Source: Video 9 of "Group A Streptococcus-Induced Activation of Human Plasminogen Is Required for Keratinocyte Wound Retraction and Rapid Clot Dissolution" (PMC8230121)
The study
The authors scratch layers of cultured human skin cells (HaCaT keratinocytes) with a 27-gauge needle, add Group A Streptococcus (GAS) and human plasminogen, and film the wound live. They ask what two bacterial factors do there: PAM, a surface M-protein that binds plasminogen, and streptokinase, a secreted protein that activates bound plasminogen to the protease plasmin.

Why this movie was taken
It is one of the mutant conditions in the scratch-wound series. The bacteria are AP53R+S-/ΔPAM, an isogenic mutant of a skin-trophic invasive strain that lacks PAM, added at 5 bacteria per host cell with 7 µg/ml human plasminogen in serum-free medium. Single greyscale transmitted-light view (the paper mentions DIC), 20x objective, no fluorescent marker. At the start, the cell-free scratch runs roughly top to bottom between two areas of keratinocytes. Images every 10 min for 10 h at 37°C; the printed clock runs from 0 to 600 min. Scale bar 100 µm.

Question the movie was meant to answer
With bacteria lacking PAM and plasminogen present, what happens to the wound edges, the wound width and the surrounding cell layer over 10 h?

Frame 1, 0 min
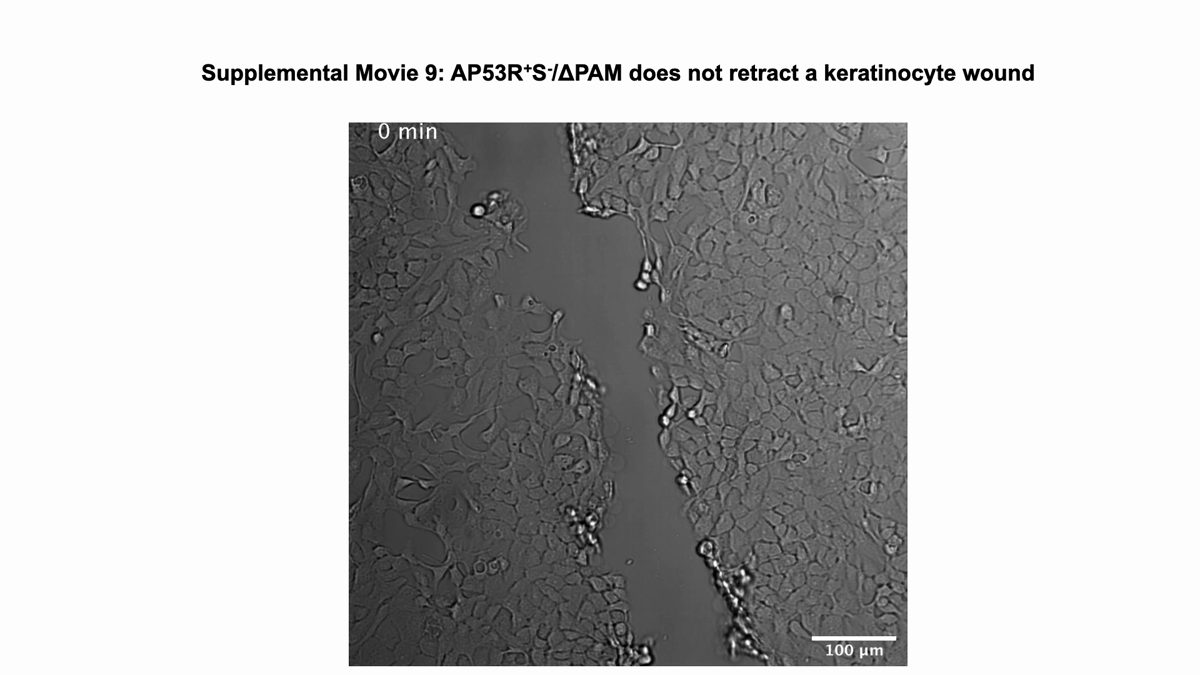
HaCaT keratinocytes form a sheet held together by cadherin-based junctions and anchored to the dish by integrins. When a scratch removes neighbours, the cells at a free edge normally flatten, extend lamellipodia and pull the followers behind them, closing the gap within hours to a day or so. The bacteria could tip this balance. PAM on the GAS surface captures human plasminogen and streptokinase activates it, so a coated bacterium carries plasmin that can cut matrix and adhesion proteins. This strain still has its streptokinase gene but lacks PAM, so the movie asks whether plasminogen harms the edge when it cannot be docked through PAM.

At time zero the wound is fresh. The gap is bare, from roughly 60-70 µm wide at mid-wound to about 150 µm higher up, and its ragged margins carry rounded, refractile cells and clumps, probably keratinocytes torn or partly detached by the needle. A few edge cells are stretched into thin strands, and no broad lamellipodia are evident yet. Behind the margin, the sheet to the right is mostly tightly packed, polygonal and flat, so its junctions look intact; the opposite sheet is looser, with spindly cells, small gaps and one larger cell-free opening in its lower part, all of which predate any bacterial effect. Individual bacteria cannot be made out with confidence at this magnification.

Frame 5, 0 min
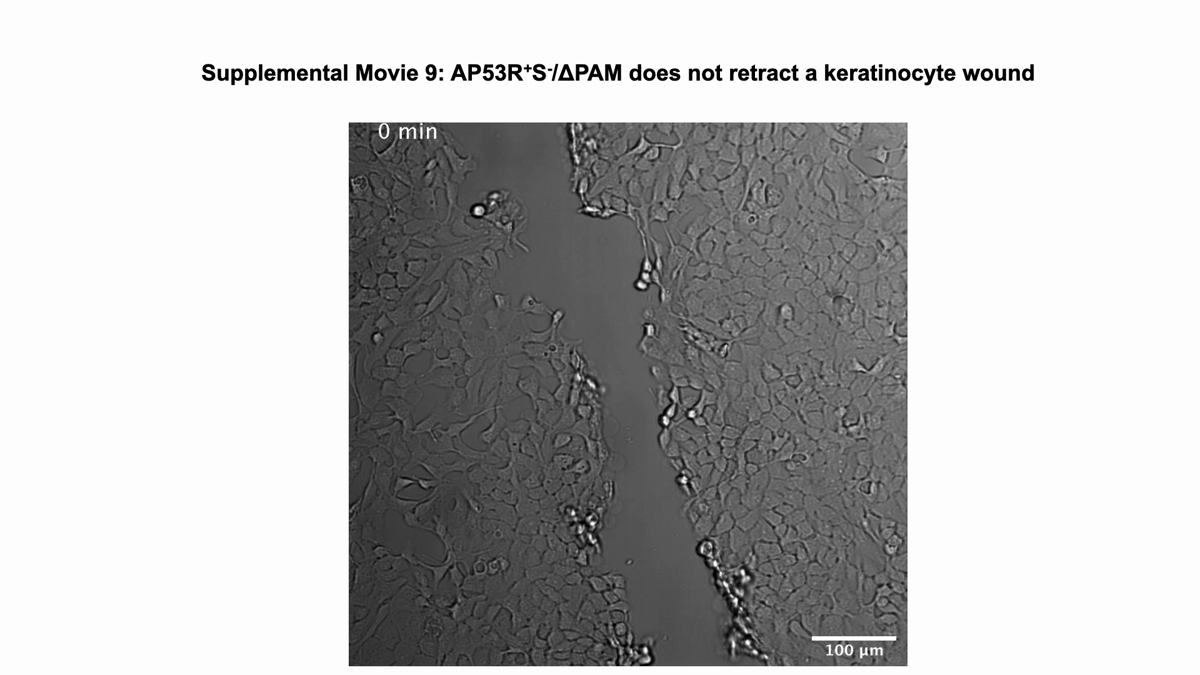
The keratinocytes have not changed, because the clock still reads 0 min: this is the same moment of the culture held on screen, with the same rounded cells and stretched strands along both margins. The stillness therefore says nothing yet about whether plasminogen or the PAM-deficient bacteria affect the edge; no biological time has passed for cells to crawl or for plasmin to act.

The gap's shape gives a baseline to judge them by. The facing edges are closest at mid-wound and farthest apart higher up, where the looser sheet is set back, so crawling cells would probably meet first at mid-wound, whereas loss of adhesion should draw the margins apart.

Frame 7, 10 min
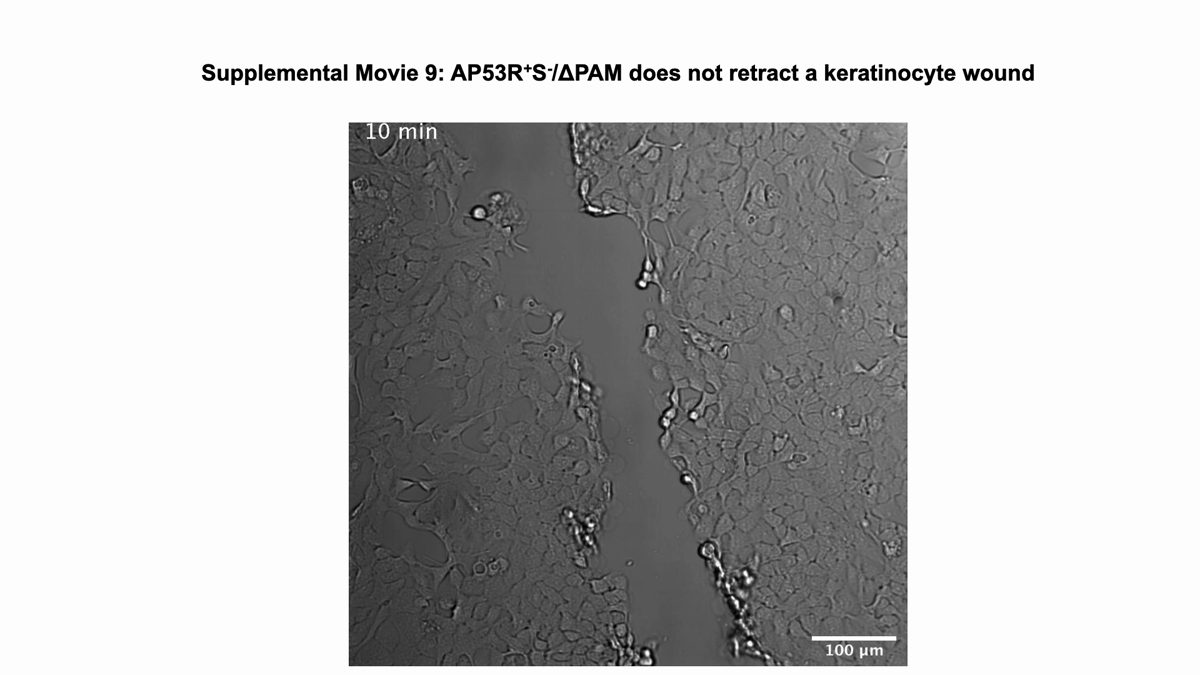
Both keratinocyte margins are still holding their ground after 10 minutes: the gap has not measurably widened or narrowed, and the stretched strands and rounded cells at the edges remain tethered where they were. The cell-matrix and cell-cell attachments that survived the scratch are therefore still bearing load.

Only small adjustments show. Some refractile edge cells and clumps, mainly low on the right margin, have shifted or changed shape slightly, and one bright rounded body over the left sheet has gone, probably a loose cell or fragment drifting away. The left sheet's outlines look softer, which could mean early flattening, but a slight focus change would do the same.

No broad lamellipodia are evident. In epithelial wounds generally, edge cells need tens of minutes or more to polarise, and plasmin would need time to form, so this early stability does not yet show that losing PAM is protective.

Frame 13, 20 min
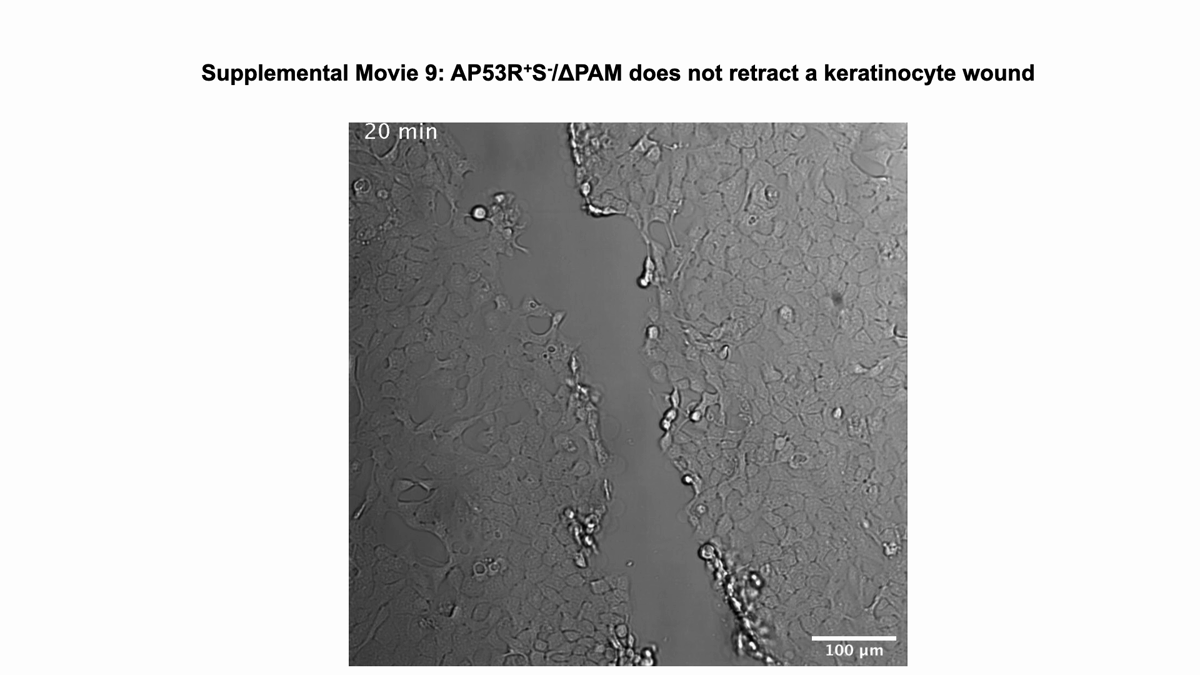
The keratinocytes at the right margin are beginning to reshape locally, while both edges stay put and the gap keeps essentially the same width. In the upper part of that margin, the strand-tethered rounded cells have drawn together into a compact teardrop. Just below and behind them, a ridge of refractile, stretched cells has become flatter and lower in contrast. Actomyosin tension and re-spreading on the matrix after the scratch probably explain both changes; a slight focus shift could account for some of the lost contrast.

A very faint, thin outline now extends into the gap from the left edge at mid-wound, possibly an early lamella, but it is too weak to count as advance. The right sheet remains continuous, with one small cell or fragment within it now more compact and refractile, which could be rounding or death. Nothing yet suggests widespread loss of adhesion, though 20 minutes is still early for plasmin damage.

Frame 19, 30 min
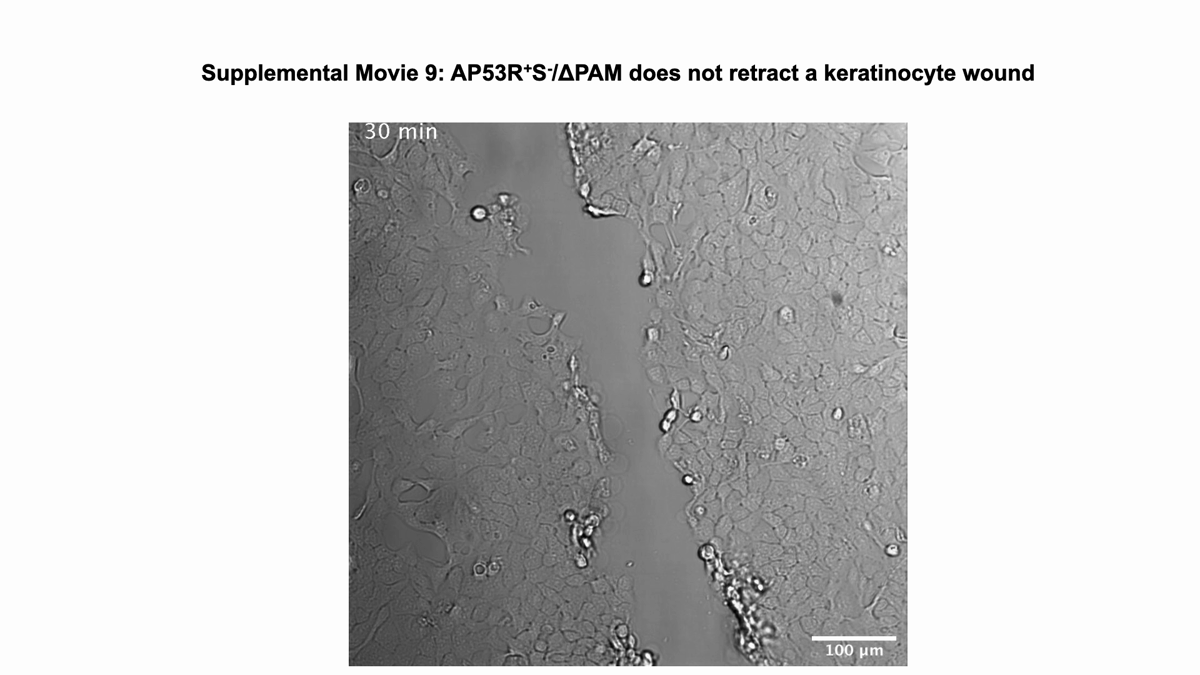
The keratinocyte edges still hold at 30 minutes: neither margin has clearly advanced or pulled back, and the cells behind the right edge remain closely joined. Surviving adhesions are therefore still carrying the sheet's tension, with no sign of a spreading loss of attachment.

The changes are confined to individual cells. The teardrop on the upper right margin has condensed further into a small refractile ball on a thinner tether, as expected if actomyosin pulls in a poorly attached cell. A narrow refractile cell low on the left margin has become broader and fainter, perhaps re-spreading, and the lower right clump has rearranged.

The faint outline I called a possible early lamella now looks smooth and nearly circular, with similar ones nearby. Large membrane blebs from needle-damaged cells are a better guess, since a lamella would normally be an irregular fan. Scratch injury could explain all this without plasmin.

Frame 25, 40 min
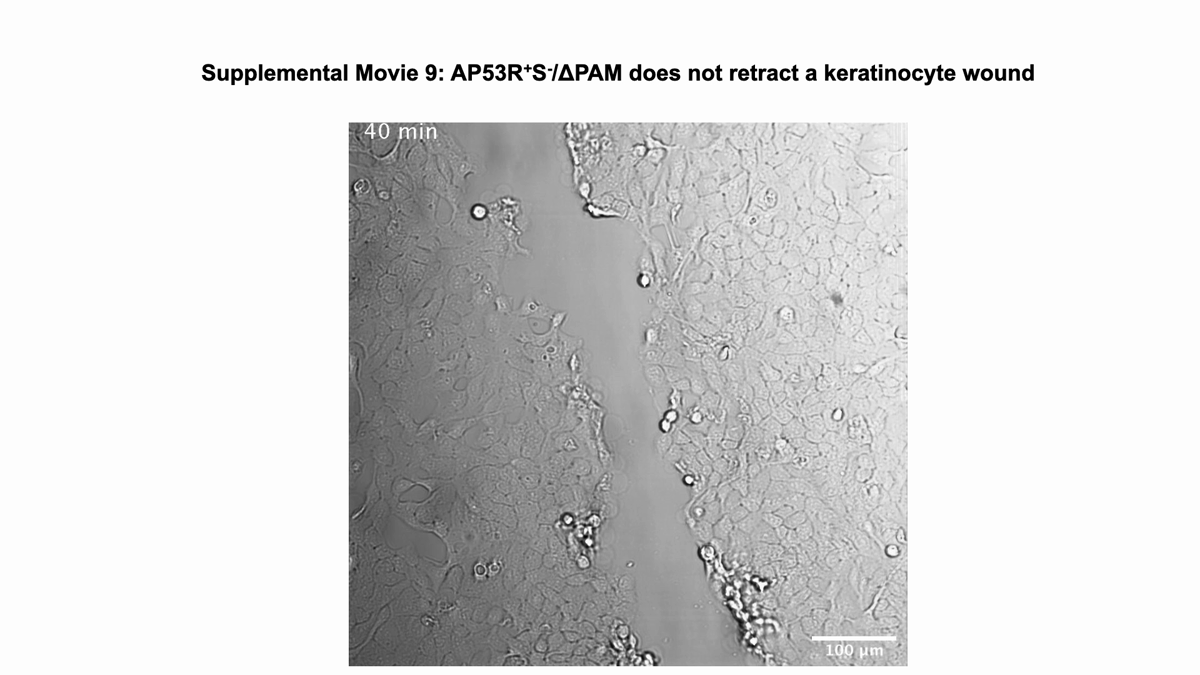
The keratinocyte edges still hold at 40 minutes, with no measurable change in gap width, while a few poorly attached cells along the right margin continue to round up. At mid-wound there, an elongated refractile body has resolved into two distinct, compact balls. They are probably neighbouring cells losing their grip on the matrix and contracting under cortical actomyosin tension, though a dividing cell cannot be excluded from this pair of frames. The ball higher on that margin is also slightly rounder but remains in place, so it is not yet free.

This rounding stays confined to scattered cells and does not spread into the sheet, whose polygonal cells remain joined right up to the edge. The sheet's sharper outlines come with uneven brightening of the illumination, so they are not evidence of junctions opening. Scratch damage still explains these isolated cells without invoking plasmin, and neither edge shows a convincing lamellipodium.

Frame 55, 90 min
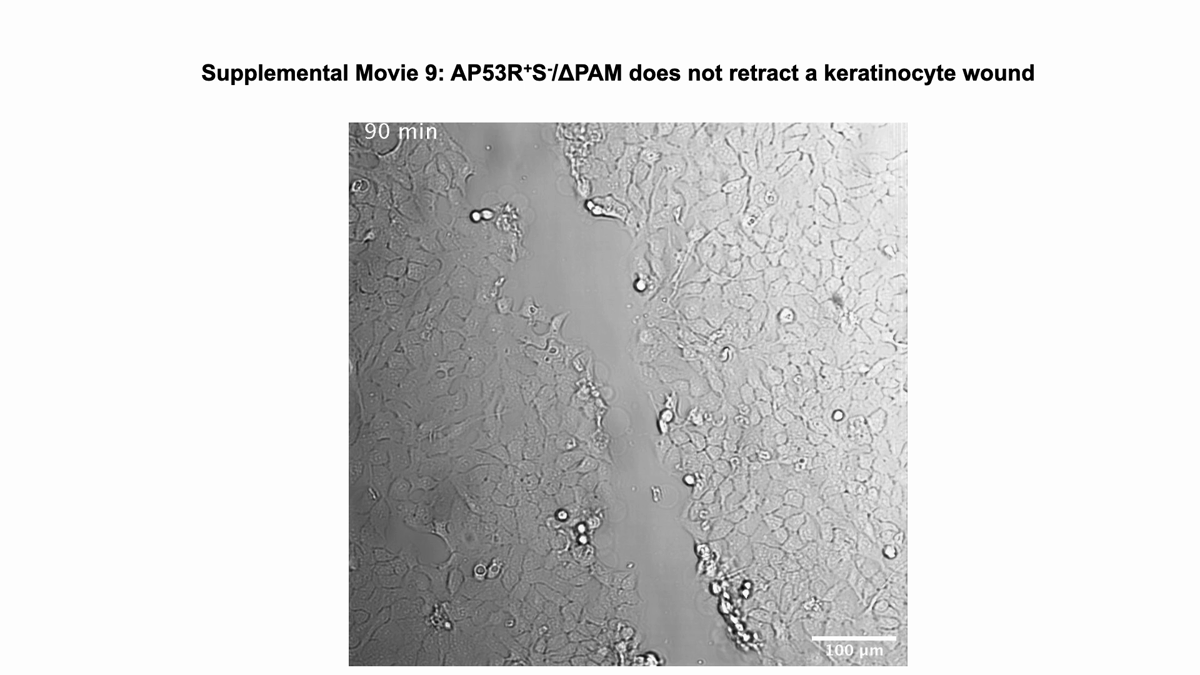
The keratinocytes remain attached, alive enough to divide, and are starting to spread into the wound by 90 minutes. Beside the upper left margin, the large round cell stays single through 60 minutes, then becomes two smaller touching balls by 70. This is most likely mitosis, in which a cell rounds up before cleaving, so at least that rounding was probably not plasmin-driven detachment.

Neither margin retracts. Thin, flat cell edges, probably lamellae, extend from the right margin above mid-wound and just above its lower clump, and material bulges from the left strand opposite, so the gap narrows by roughly 15 µm along its middle and upper-middle stretch. That is early, slow closure. The lower right clump compacts and leans slightly into the gap, and the left clump loosens as some of its cells flatten, probably by contraction and re-spreading. At the right mid-wound pair, the lower ball turns narrower by 80 minutes.

Damage stays local: a granular body in the lower left sheet, probably a dying cell, bubbles vigorously from about 70 minutes, while its neighbours remain joined. A small fragment also settles in the gap. No loss of adhesion is spreading, but later plasmin damage remains possible.

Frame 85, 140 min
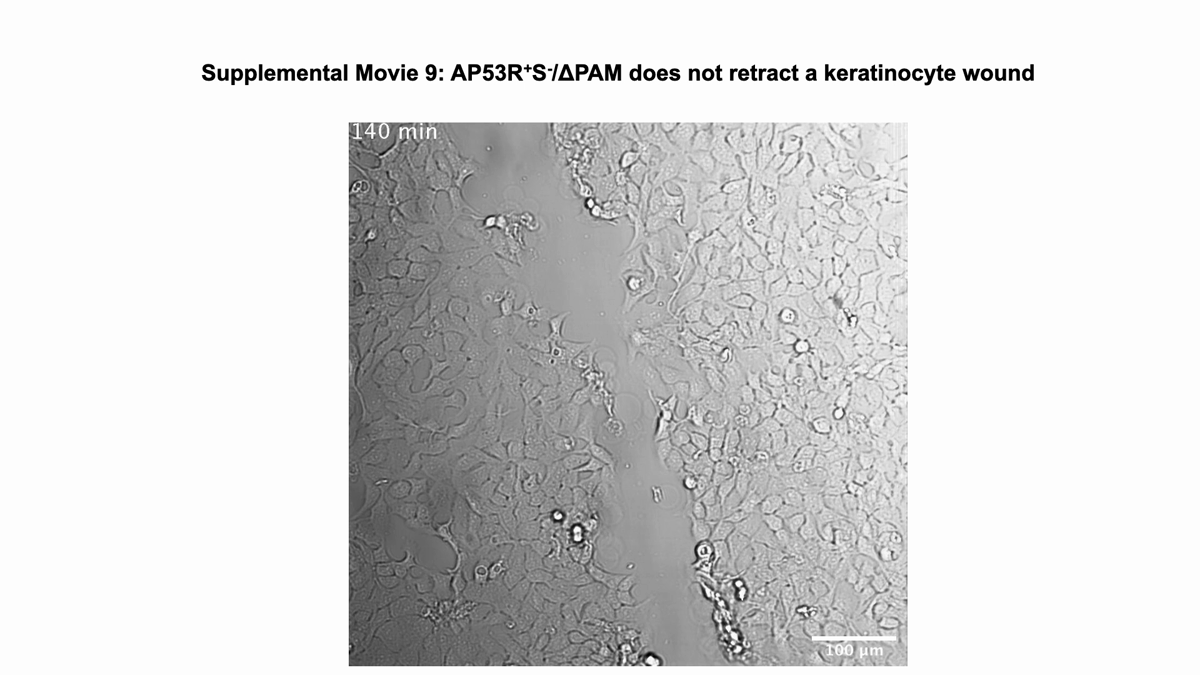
The keratinocytes are regaining attachment at several margin sites and creeping into the wound, so adhesion is improving locally. Beside the upper left margin, the two daughter balls lose their roundness from about 100 to 110 minutes and lengthen into the neighbouring clump, which now reaches slightly further into the gap; they are probably re-spreading after mitosis. On the right margin above mid-wound, the single ball holds until about 120 minutes, then grows pointed extensions and flattens, and the mid-wound pair draws out into a spindle. That rounding was therefore reversible, not irreversible detachment.

The gap keeps narrowing. On the right margin above mid-wound a star-shaped cell fans out and the edge advances by about 10 to 15 µm; at mid-wound a granular cell or cluster bulges from the left strand while the right edge creeps forward, leaving the wound only about 45 µm wide there, against 60 to 70 µm at the start. Advance is slow and led by single cells rather than a broad lamellipodial front. Short curved chains that drift briefly through the gap near 100 minutes are probably streptococci.

Within the right sheet, a cell rounds up at 130 to 140 minutes, probably entering mitosis, and a granular, blebbing body, probably a dying cell, is visible low down from about 90. Their neighbours stay joined, which argues against spreading plasmin damage so far.

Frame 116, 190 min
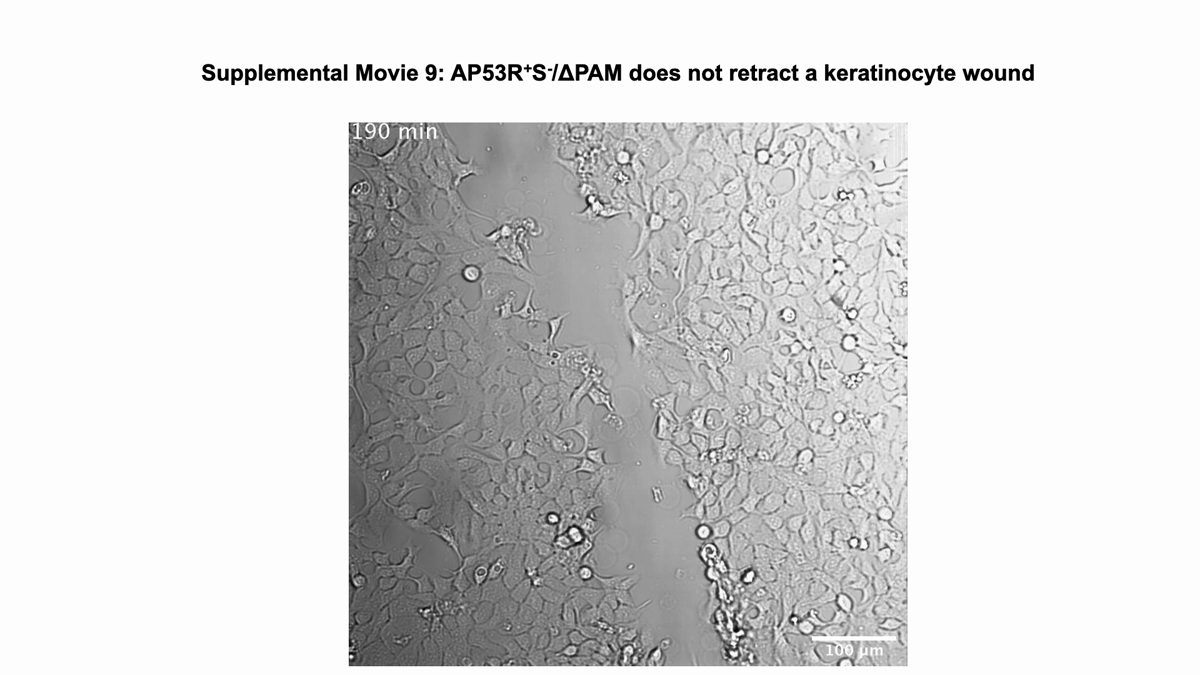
The keratinocytes keep dividing, but closure stalls and the first openings appear inside the sheets, so cohesion begins to fail while adhesion still supports mitosis. In the right sheet, the cell that rounded at 130 to 140 minutes becomes a touching pair near 180 minutes and has lost its bright round shape by 190, as expected for mitosis followed by re-spreading. Two other round cells there also become pairs. More cells round up: one beside the upper left margin and one just above the lower right clump, both by 180 minutes, and one in the lower left sheet by 160. They are probably entering mitosis, but early detachment is possible until they divide or spread.

Rounded, cell-free openings form between cells of the left sheet from about 160 minutes and in the upper right sheet by 180 to 190, the largest reaching a few hundred square micrometres. Actomyosin is probably pulling cells apart at weakened junctions; plasmin formed without PAM is one possible cause. At the margins, a ball on the upper right flattens and the upper left clump spreads further, yet gap width now holds, at about 40 µm at mid-wound. A granular, blebbing body, probably a dying cell, appears in the right sheet by 160 minutes.

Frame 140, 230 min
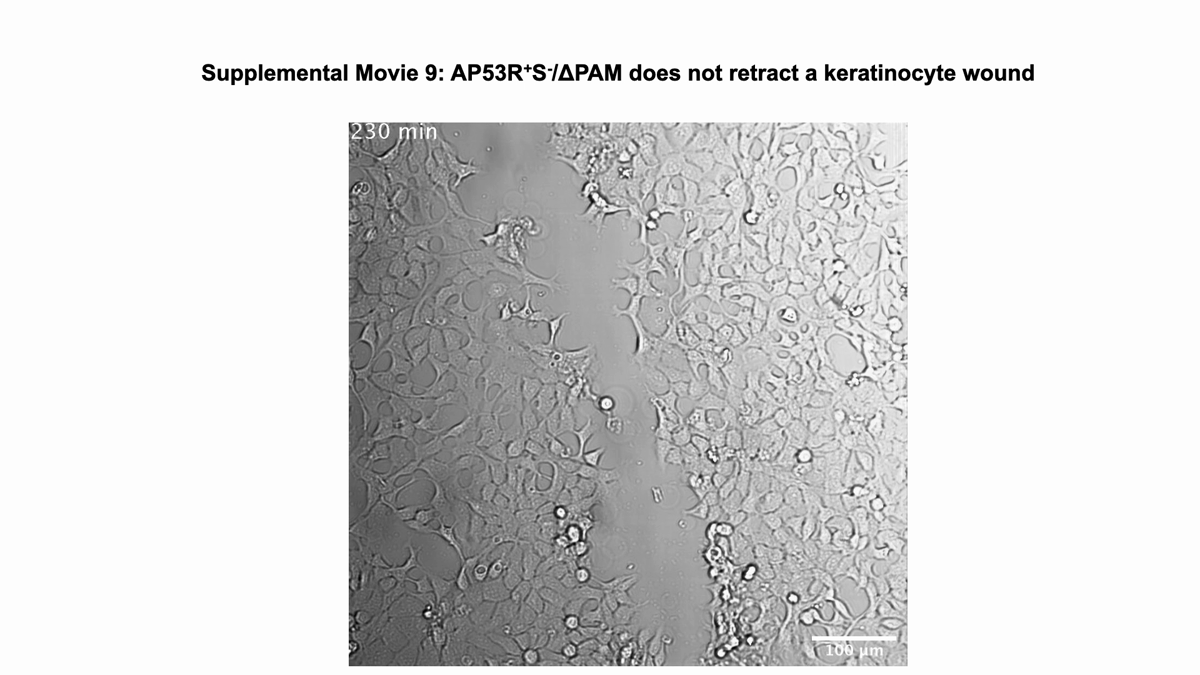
The keratinocytes are still dividing, but the loosening inside their sheets is spreading, so cell vitality and cell cohesion are separating further. The round cell beside the upper left margin and the one above the lower right clump both become pairs by 200 minutes. The first pair has re-spread by 210, supporting mitosis rather than detachment. The ball on the upper right margin becomes a pair by 230.

Meanwhile, another rounded cell-free opening appears in the far right sheet by 210 to 220 minutes and reaches about 800 µm² by 230, while openings in the left sheet persist. Along the upper right margin, thin, spread cells draw into pointed strands with concave spaces between them. On the left mid-wound strand, an elongated cell rounds into a ball, either entering mitosis or losing its grip.

Actomyosin tension is probably outpulling some adhesions. Low-level plasmin formed without PAM, other bacterial products or serum-free stress could weaken them. The wound edge also changes direction: the right margin, which had crept forward, begins to draw back by several micrometres along its upper-middle and lower parts, so closure has given way to slow widening.

